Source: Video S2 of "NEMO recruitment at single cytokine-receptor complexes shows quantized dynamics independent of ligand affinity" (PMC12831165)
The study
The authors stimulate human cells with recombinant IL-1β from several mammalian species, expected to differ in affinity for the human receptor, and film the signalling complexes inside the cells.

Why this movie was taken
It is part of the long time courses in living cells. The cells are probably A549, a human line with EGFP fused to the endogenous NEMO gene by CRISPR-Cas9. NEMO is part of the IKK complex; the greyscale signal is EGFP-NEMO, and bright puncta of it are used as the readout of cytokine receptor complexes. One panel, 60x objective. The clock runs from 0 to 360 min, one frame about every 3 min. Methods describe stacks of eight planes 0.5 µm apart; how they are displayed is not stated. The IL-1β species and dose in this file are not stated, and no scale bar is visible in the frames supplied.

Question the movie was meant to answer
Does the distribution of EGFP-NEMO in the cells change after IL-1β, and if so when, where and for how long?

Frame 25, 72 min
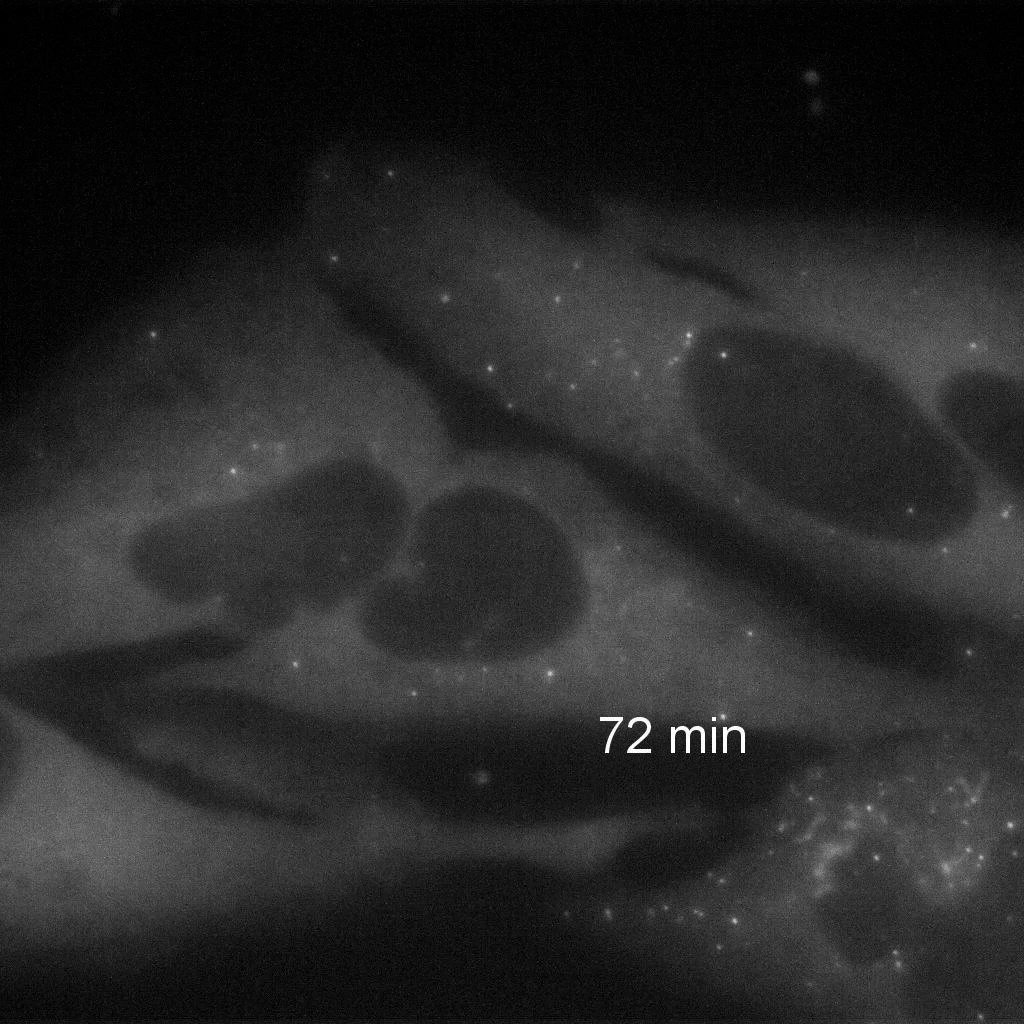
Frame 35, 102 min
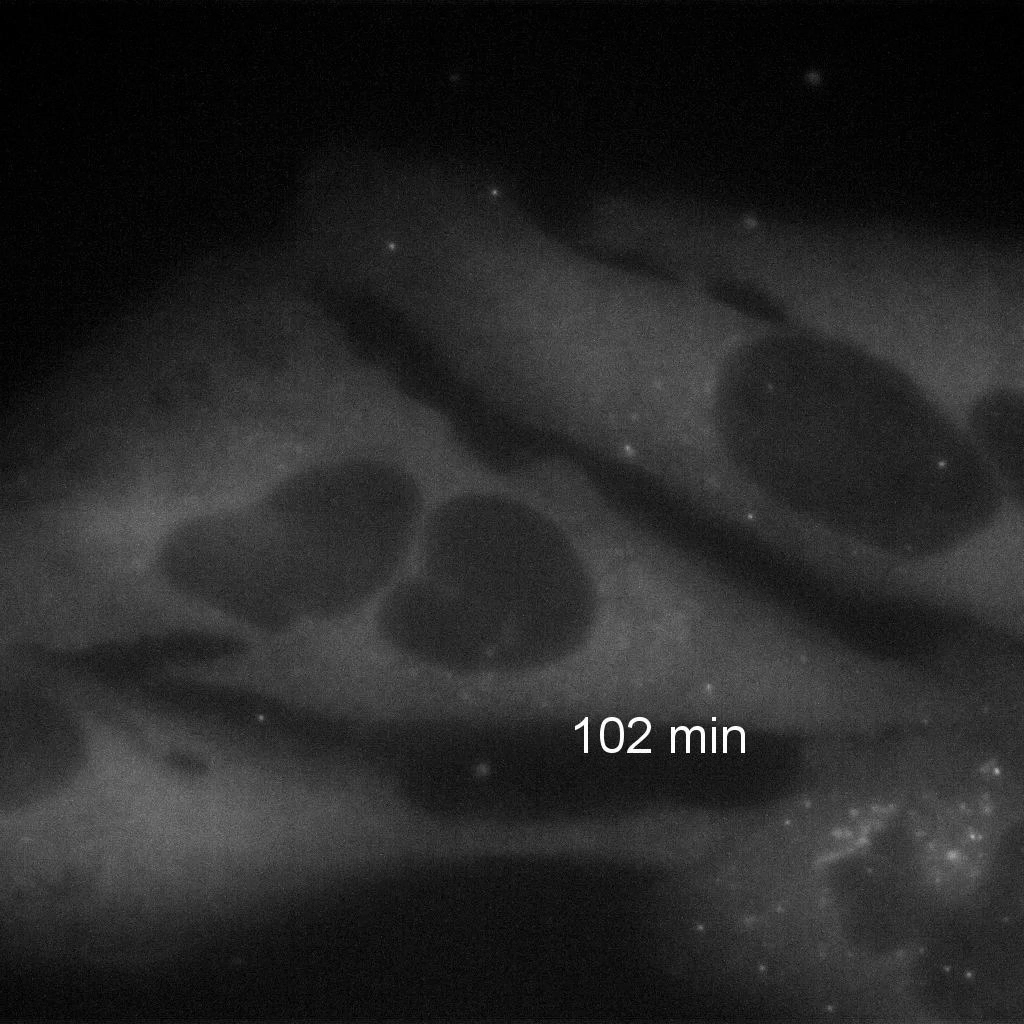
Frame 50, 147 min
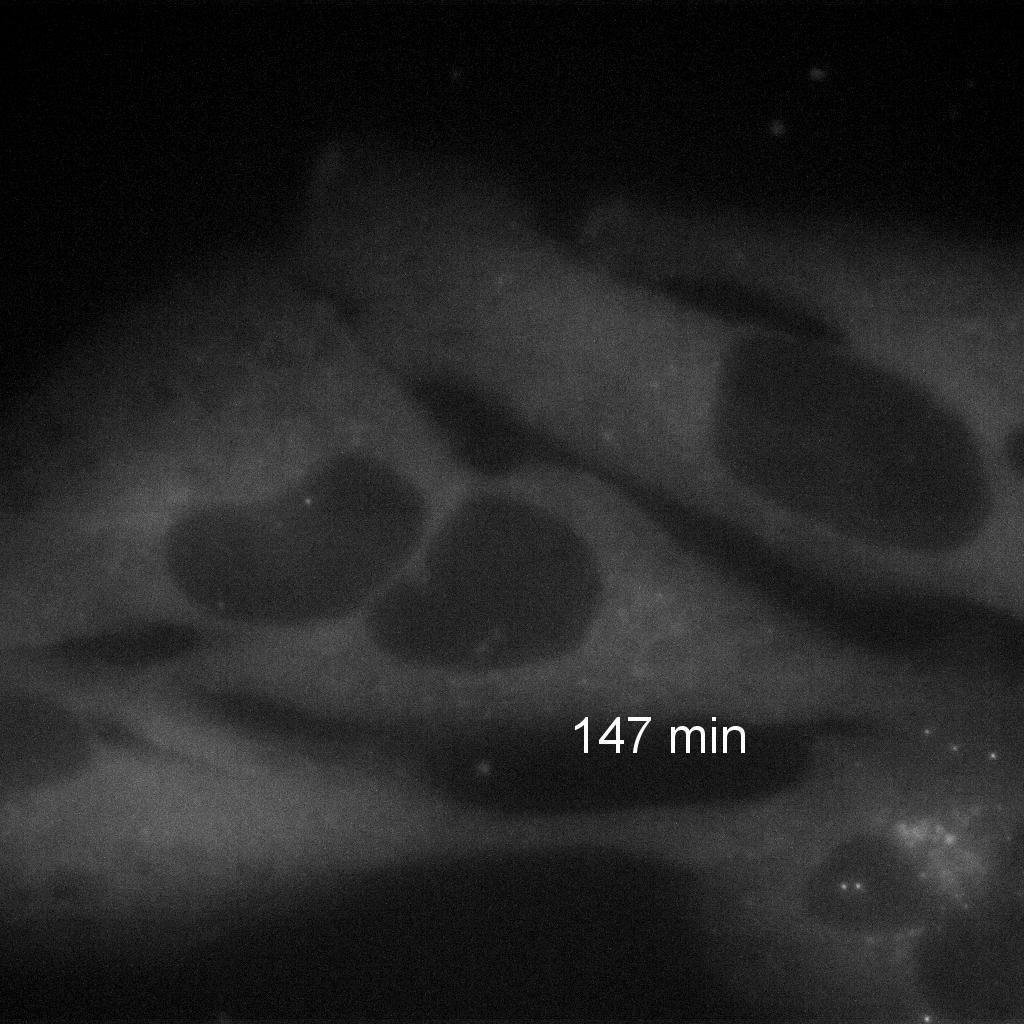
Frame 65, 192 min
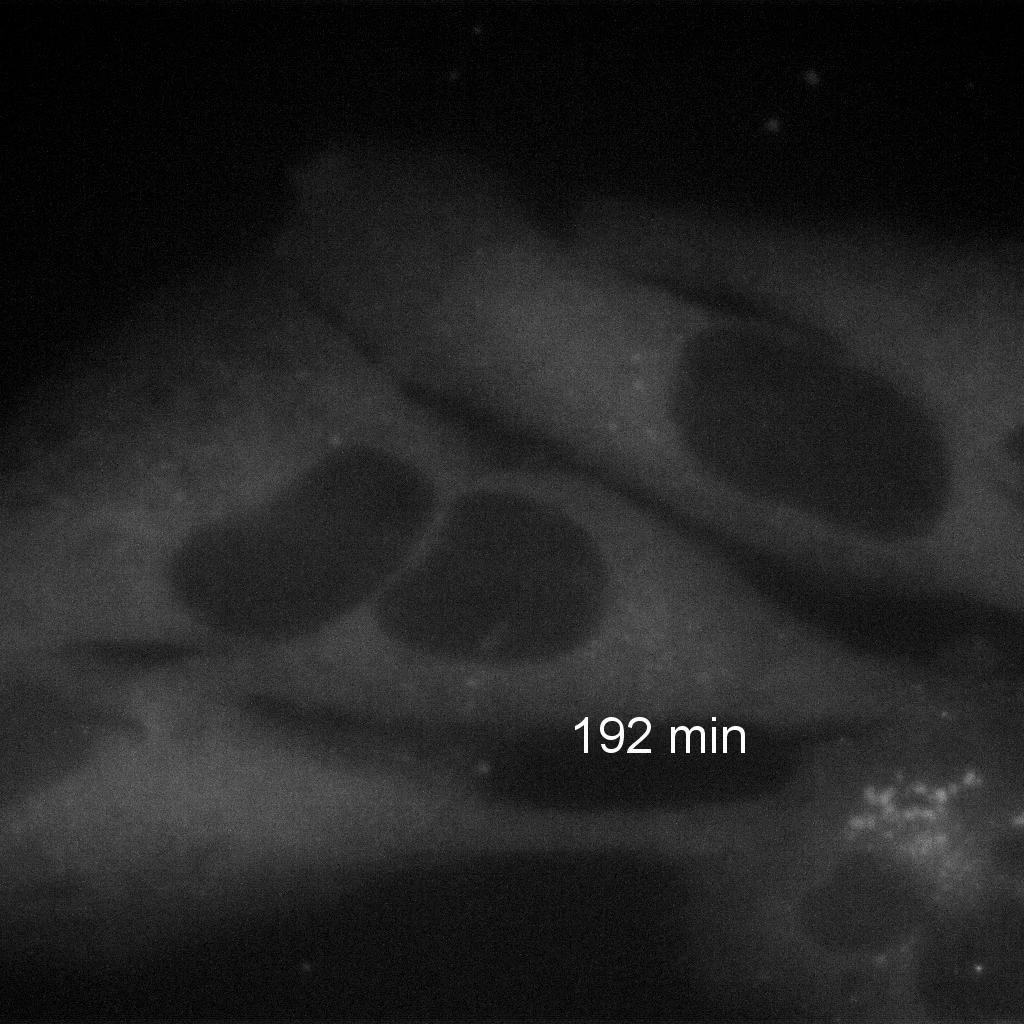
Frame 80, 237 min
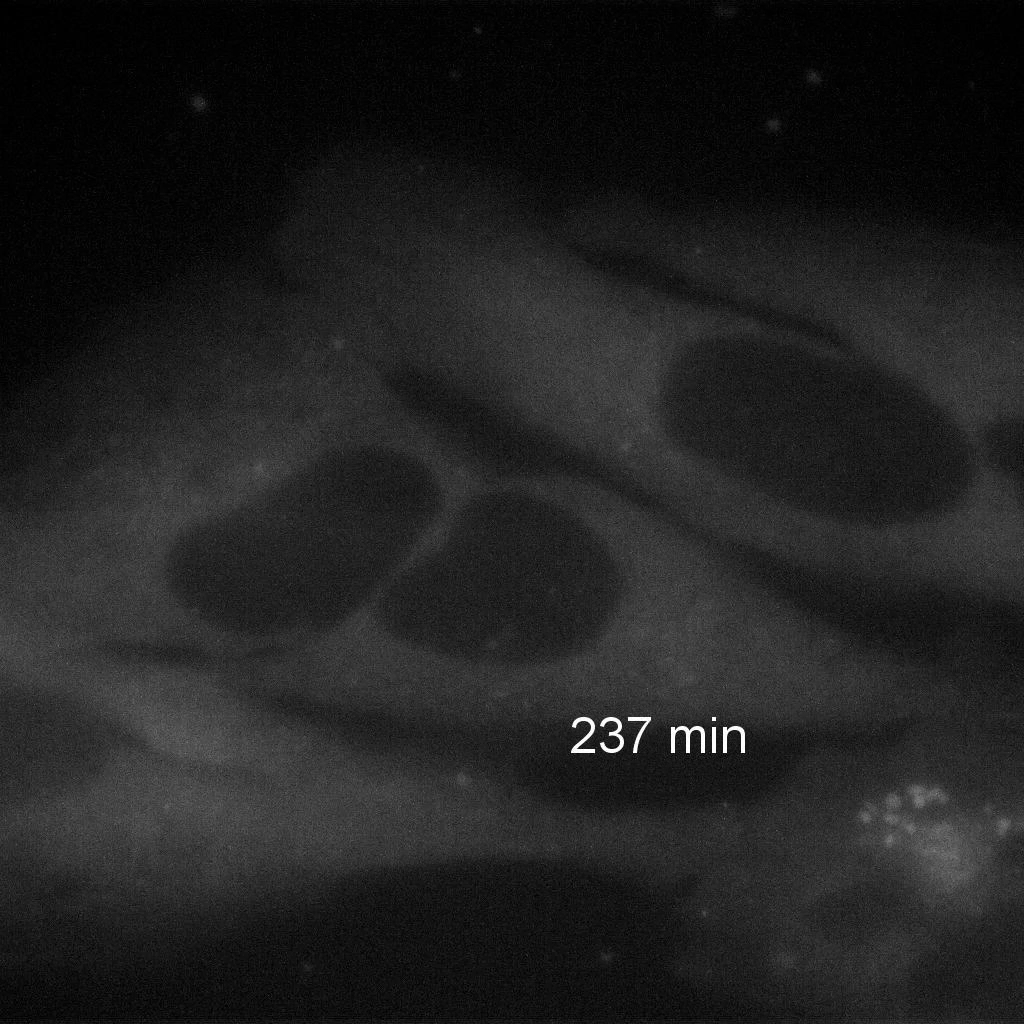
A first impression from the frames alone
Curled, beaded strands appear in one frame step and later become round bodies. Seen: strands are present at 153 min beside a patch that stays in place, and by 192 min they form a chain of blobs. Curved strands return at 360 min. No label identifies them. Inference: tubular lysosomes or endosomes switching between tubules and vesicles, or mitochondria carrying ubiquitin and NEMO or autofluorescence. If NEMO coats these membranes, this would be a late, receptor-distant site of NEMO in a strong responder.

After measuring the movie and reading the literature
Beaded strands light up within three minutes
In one cell that answered IL-1β strongly, curled beaded strands absent at 150 min were bright at 153 min in the channel that shows NEMO, and rounded up over the next hour; what they are, and whether they carry NEMO, is untested.

What cannot be tested comes first. The film has no organelle marker, no cells without EGFP, no unstimulated control and no single planes. The nature of the strands, whether they carry NEMO, and any link to IL-1β are therefore open.

What is seen: in 1 of about 5 cells in the main movie, and in 0 of 2 other movies, curled beaded strands appear between one frame and the next. Frame 51 (150 min) has none; frame 52 (153 min) has several. Signal in the zone rises 4.8-fold, and contrast inside the outlines goes from 1.1 to 18.4. It is the largest single-frame gain of light in that zone, and in the whole visible cell, of 110 steps examined; other cells and the right image edge do not share it. Focus and exposure elsewhere are unchanged. Median aspect ratio falls from about 1.8-2.2 to 1.1 by frame 69.

The first reader missed earlier relatives: ring- and strand-like bodies at 51-105 min, and a sudden perinuclear crescent at 51 min in the same cell, second in a blind search.

Several measurements limit the story. The regional light gain at 153 min fades faster than other cells do, and after 51 min it fades within one to three frames. This could be movement in and out of the stack, or out of my box. The neighbouring patch also declines later.

One measurement helps. Bright perinuclear bodies present before IL-1β can act fade quickly under the imaging light: by a fifth in two frames in this same cell, and by 70% in 12 frames in another movie, with cytosol falling much less. The strands held their contrast through 17 time points. They are thus probably not the same fast-fading material.

My leading inference, about 40%, is that damaged mitochondria acquired EGFP-NEMO. GFP-NEMO is known to do this when the outer membrane fails, and another paper says IL-1β can place ubiquitin on mitochondria. Local movement into view (about 25%), lysosomal or autofluorescent change (about 15%) and tubular endosomes (about 10%) remain. Light damage could be the trigger.

The source paper's four main figures, its supplement text and Figure S2 deal only with puncta. At best this is a new setting for a known behaviour, seen once. TOM20 and LAMP1 markers, parental A549, unstimulated cells under equal light and the original planes would decide.

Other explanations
1. Local movement into view from above or below the roughly 4 µm stack: about 25%. For: a fuzzy blob shows for one frame at 138 min nearby; bodies of this kind were seen earlier in the cell; nuclear shape changes around frame 18; the light gain partly fades. Against: almost no haze beforehand (strand-centre low-pass 54.9 at frame 51, 75.3 at frame 52), net light rises over the whole visible cell, receptor puncta are sharp throughout. Not excluded: projection method not stated. Entry from the right edge is unlikely (edge strip unremarkable).
2. Autofluorescence or lysosomal change, including EGFP in acidic bodies becoming visible: about 15%. For: bright perinuclear bodies precede any IL-1β effect in all 3 movies and fade fast, unlike cytosol: supplement-6 bodies 33.9 to 10.0 in 12 frames while cytosol went 80.1 to 58.7 (fixed mask, so motion may add to it). Against: the strands did not fade that way. EGFP unquenching is untouched by this test.
3. Tubular endosomes or lysosomes switching shape, with NEMO: about 10%. Fits shape only.
4. Golgi fragments, landed material, other: about 10%.
Splice, exposure or display change: excluded.

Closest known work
Nearest paper opened: PMC10943237 (passages): GFP-NEMO rapidly recruited to mitochondria after outer-membrane permeabilisation, live U2OS, ubiquitin dependent. Same: sudden NEMO-channel labelling of an intracellular structure. Differs: drug-induced, mitochondrial marker present, every 10 min. What would be left as new: a local, sudden event in one cell of a cytokine-only film, if the strands are mitochondria carrying NEMO, which is untested.
PMC9889916 (opened in passages): NEMO condensates after IL-1β; states that M1/K63 chains form at the mitochondrial outer membrane after TNF and IL-1β, citing Wu 2022, and proposes mitochondria as scaffold. Passages read describe no late strands.
PMC9753471 (Wu 2022): tried, not in the open collection.
Harding 2023 'Damaged mitochondria recruit the effector NEMO': seen only as a reference, not found; possibly nearer.
PMC12459955 (opened in passages; abstract): lysosomal damage activates TAB-TAK1-IKK through K63 ubiquitin; NEMO passages returned show no strands.
PMC3271075 (abstract): viral redirection of NEMO to autophagosomes. PMC10730909 (abstract): NEMO as autophagy adapter.

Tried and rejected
Global focus, exposure, splice: no change. Transfer from the soft patch at the step: no matching loss, though the patch declines later. Arrival from the lamella above or the right edge: no signal there. Faint strands or haze already in place: almost none. Long-term bleaching of patch against cytosol: does not discriminate; short-term fading does separate strands from the pre-stimulus bodies. Same event in other cells or movies: not found; the same search ranks the known event first. Claim of repeated bursts narrowed: the frame-18 event differs in shape and its regional gain faded within one to three frames.

